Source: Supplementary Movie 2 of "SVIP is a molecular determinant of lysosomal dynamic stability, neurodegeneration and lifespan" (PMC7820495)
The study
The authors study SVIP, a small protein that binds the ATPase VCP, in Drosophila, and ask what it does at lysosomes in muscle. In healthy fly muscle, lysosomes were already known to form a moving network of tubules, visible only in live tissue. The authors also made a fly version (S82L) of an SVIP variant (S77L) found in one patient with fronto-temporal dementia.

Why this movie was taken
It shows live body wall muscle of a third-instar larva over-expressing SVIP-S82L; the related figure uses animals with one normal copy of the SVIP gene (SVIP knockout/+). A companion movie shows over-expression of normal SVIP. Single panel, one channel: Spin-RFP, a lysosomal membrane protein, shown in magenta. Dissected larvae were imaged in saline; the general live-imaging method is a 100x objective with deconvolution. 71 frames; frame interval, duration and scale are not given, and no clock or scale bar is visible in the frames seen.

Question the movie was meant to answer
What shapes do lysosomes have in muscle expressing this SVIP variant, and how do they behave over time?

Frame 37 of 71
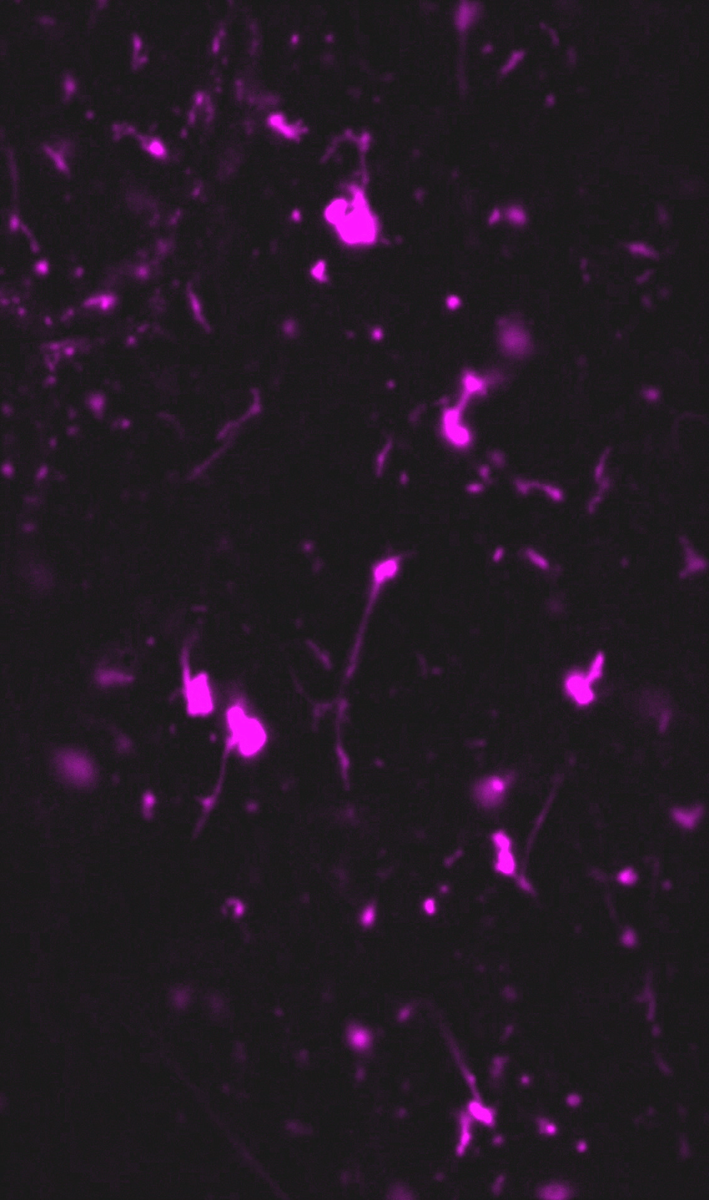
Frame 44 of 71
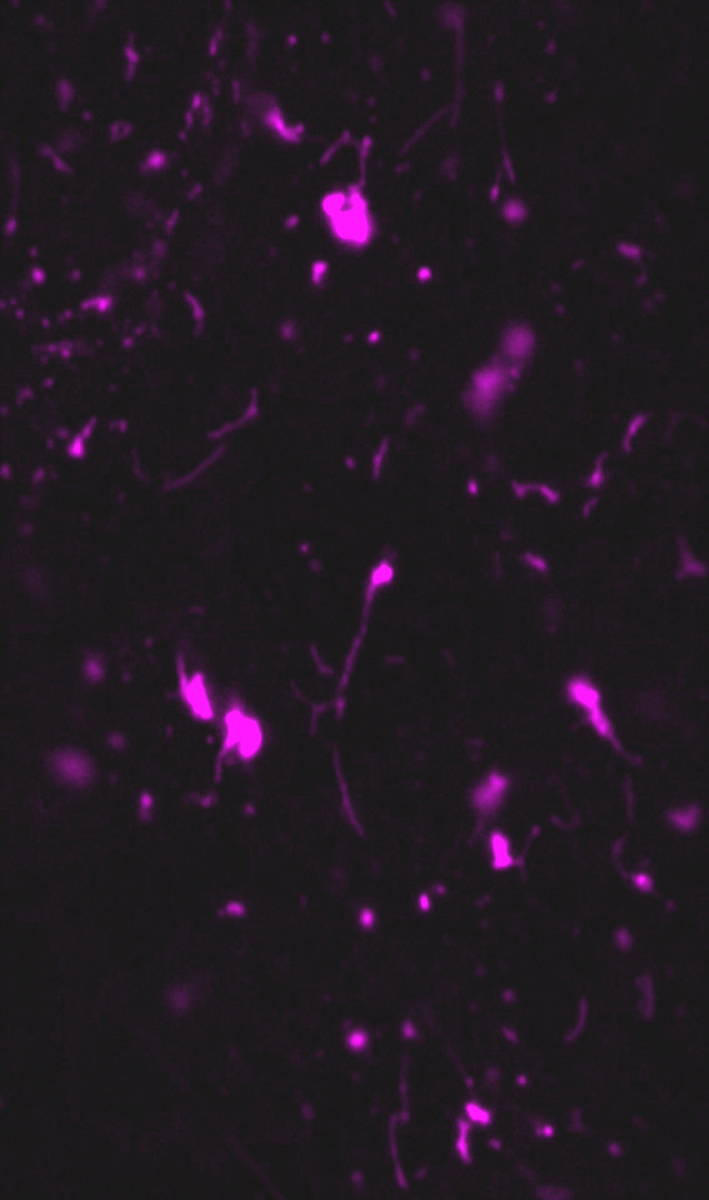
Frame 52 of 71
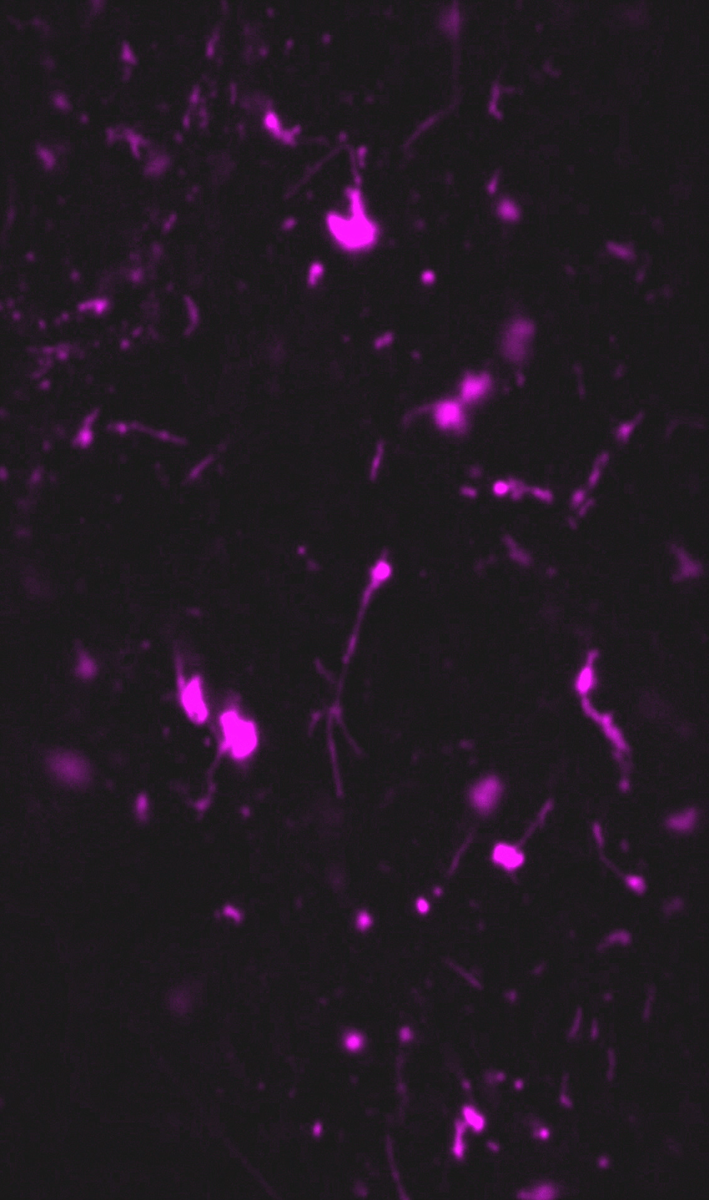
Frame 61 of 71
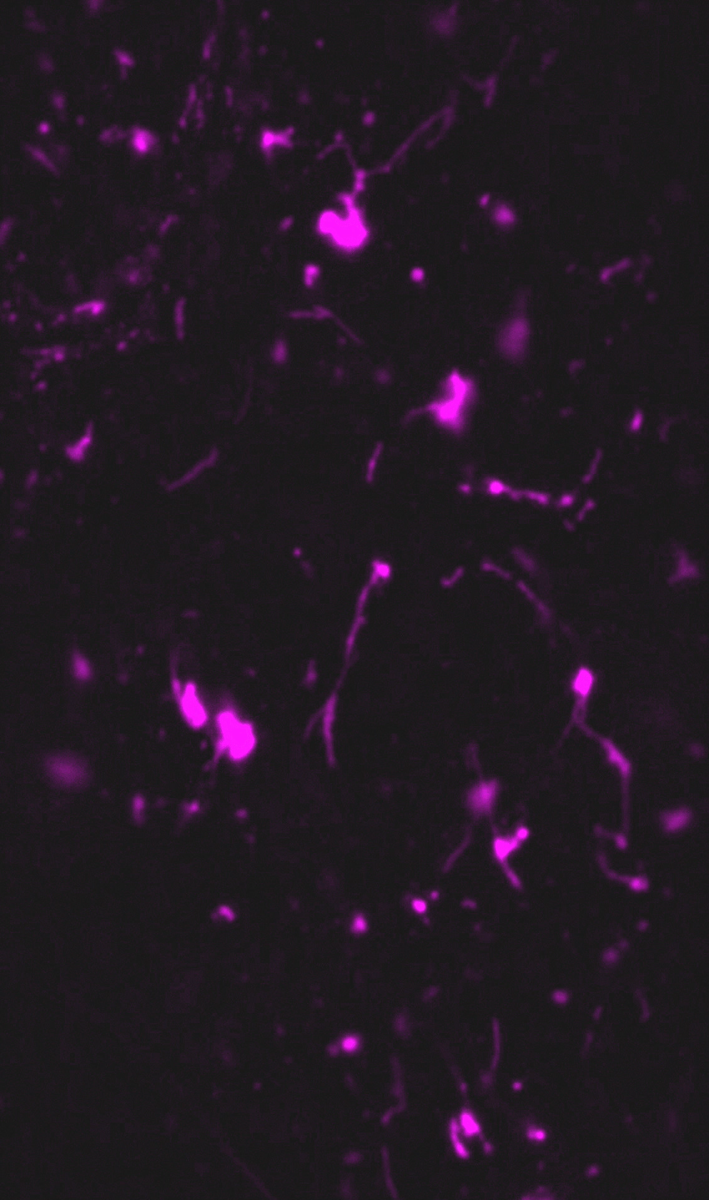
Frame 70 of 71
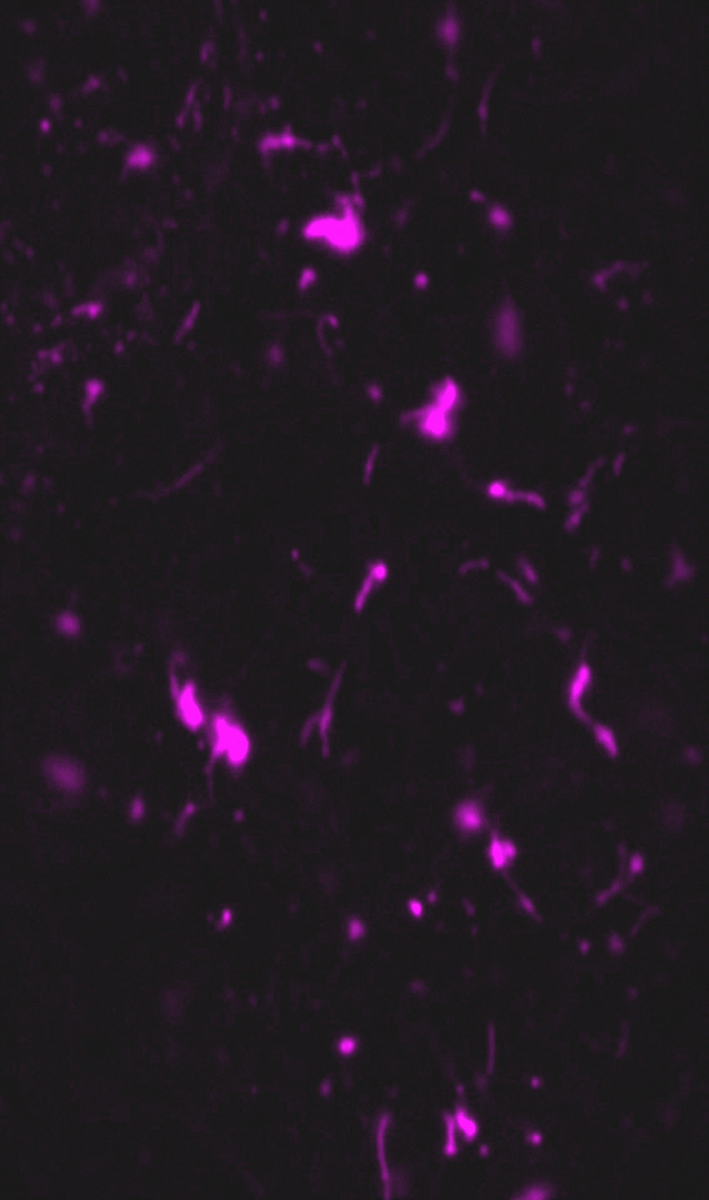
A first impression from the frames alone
Joining and later cutting may hand tubule membrane from the central lysosome to the branched tubule. Seen: the tail meets the branched tubule at about frames 33-35 and stays continuous until about 65. After the break, the freed branched piece reaches further toward the head than the branched tubule did just before joining. The stub left on the head is shorter than the joined tail, and the head looks smaller than in the early frames. Inference: the cut fell on the head's side of the original join, so the recipient kept tubule that came from the central lysosome. Lysosomes could then share membrane in portions without a lasting network, and a break away from the join would favour true fusion over docking. The notes report the break but not this net gain. Stretching of the freed piece, focus changes and loss of its other arms are alternatives.

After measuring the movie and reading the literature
A lysosome may hand membrane to another
In one fly muscle making a disease-linked protein variant, one lysosome joins a neighbour by a thin tube that later snaps nearer the first lysosome, and a bright patch moving down the tube just beforehand suggests, but does not prove, that membrane was handed over.

What is missing comes first. Transfer of membrane needs photoconversion, a luminal dye and volumetric stacks; none can be run on this one-colour movie. I also did not repeat the flow measure on unconnected lysosomes. The claim rests on one lysosome pair in one muscle.

The sequence that the reader described is real. A bright lysosome extends a tail, which meets a dimmer branched tubule at frame 35, stays linked to frame 64 and parts at frame 65. The first gap lies about 45-75 px on the head's side of the branch node. Before joining, the recipient's nub reached 15-23 px from the node; afterwards the freed arm reaches 40-70 px. That fits a recipient keeping part of the bridge. Yet the freed arm regrows 30 px without help, so its length is not proof.

A second clue was not in the reader's note. At frames 58-60 signal leaves the head and thickens the tail; from 60 to 61 the tail loses 15.8k units and the branch core gains 15.2k, the core's largest one-frame change, in a steady field. This looks like a slug passing through a continuous tube. Three measurements limit it. The same core jumped by 12.0k and 8.5k earlier, with no bridge, when its own arms moved. By frame 64 the core had lost most of the pulse and the head had partly recovered, so movement may go both ways. Against the frames just before, the core is about 1.4 times brighter relative to the field after frame 61, and only about 1.15 times at frames 64-65. The freed piece as a whole exceeds its bleach-corrected expectation by only 5-15%, within error.

The same lysosome lost 19% of its signal at frames 11-15 while the field changed 2%, and a free tubule appeared beyond the branch point. That break opened beside the node on the path, so only 1 of 2 breaks is clearly away from the join. Two other bodies shed tail pieces, with 0 of 2 showing a recipient. In the normal-SVIP movie the one bridge followed broke at its join; this says nothing firm about genotype.

The paper reports extension, scission and fusion in health, infers failed fusion in the knockout, and says S82L tubules are no longer visible; its figures count shapes. The 2015 paper covers each separate step. What is left is a plausible single case of a known kind of event, with cause and genotype dependence untested.

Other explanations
1. Docking or overlap along a shared track, with the freed arm regrowing by itself (25%). FOR: tip regrows 30 px in 69-71; in WT a bridge broke at its join (0 of 1 with a remnant); the earlier break opened beside the node on the path. AGAINST: balanced tail loss and core gain at 60-61; a first gap well away from the node at 65.
2. The recipient's own arms shortening or moving into the core band, or focus change (20%, may coexist). FOR: unbridged core jumps of +12.0k and +8.5k; core decays by 64 and rises again after the break as the lower arm shortens. AGAINST: lower total rises 46.4k (55-60) to 55.9k (61-64) as upper falls 134k to 111k, though the lower total is back to about 50k at 64.
3. Stretching of the freed piece (about 5%): some recoil at 66-69; but the node stays fixed and the core is not dimmer.
4. Drift, splicing or display artefact (<3%): excluded by checks. Bleaching and saturation do make head size a poor measure.

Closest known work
Nearest: PMC4574298 (eLife 2015, opened). Same tissue and Spin marker; extension, retraction, tubule fusion to nodes, retraction after a connection breaks, tip scission to a mobile vesicle. Left as new: one join followed by a cut away from the join, with a possible pulse of marker, in S82L muscle. Its videos were not viewed.
PMC7820495 (source, opened): see above.
PMC12459091 (opened): LRRK2/JIP4 tubules become vesicles that contact healthy lysosomes, transfer hypothesised; those tubules lack lysosomal membrane markers and there is no bridge.
PMC3359327 (opened): fusion-then-fission of mitochondria, citing partial exchange of membrane proteins in transient fusion; different organelle.
Not opened, abstract openings only: PMC8610251, PMC8186482 (lysosome fusion-fission, kiss-and-run), PMC10998583 (mitochondrial tail autotomy).

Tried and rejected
Head size: support only (saturated; field bleaches about 25%). Whole freed-piece mass: 5-15% above expectation, not decisive. Freed-tip reach: not proof, tip regrows 30 px. My earlier wording that the core stays almost twice as bright: withdrawn, since the 36-60 baseline includes a dim stretch; against 56-60 it is about 1.4-fold, and about 1.15-fold at 64-65. One-way flow: not established, the core decays and the head band recovers by 64. Frame 10 in the a check plot is a mask merging with a neighbour and was left out. A second donor-recipient pair: not found (0 of 2 other shedding bodies).

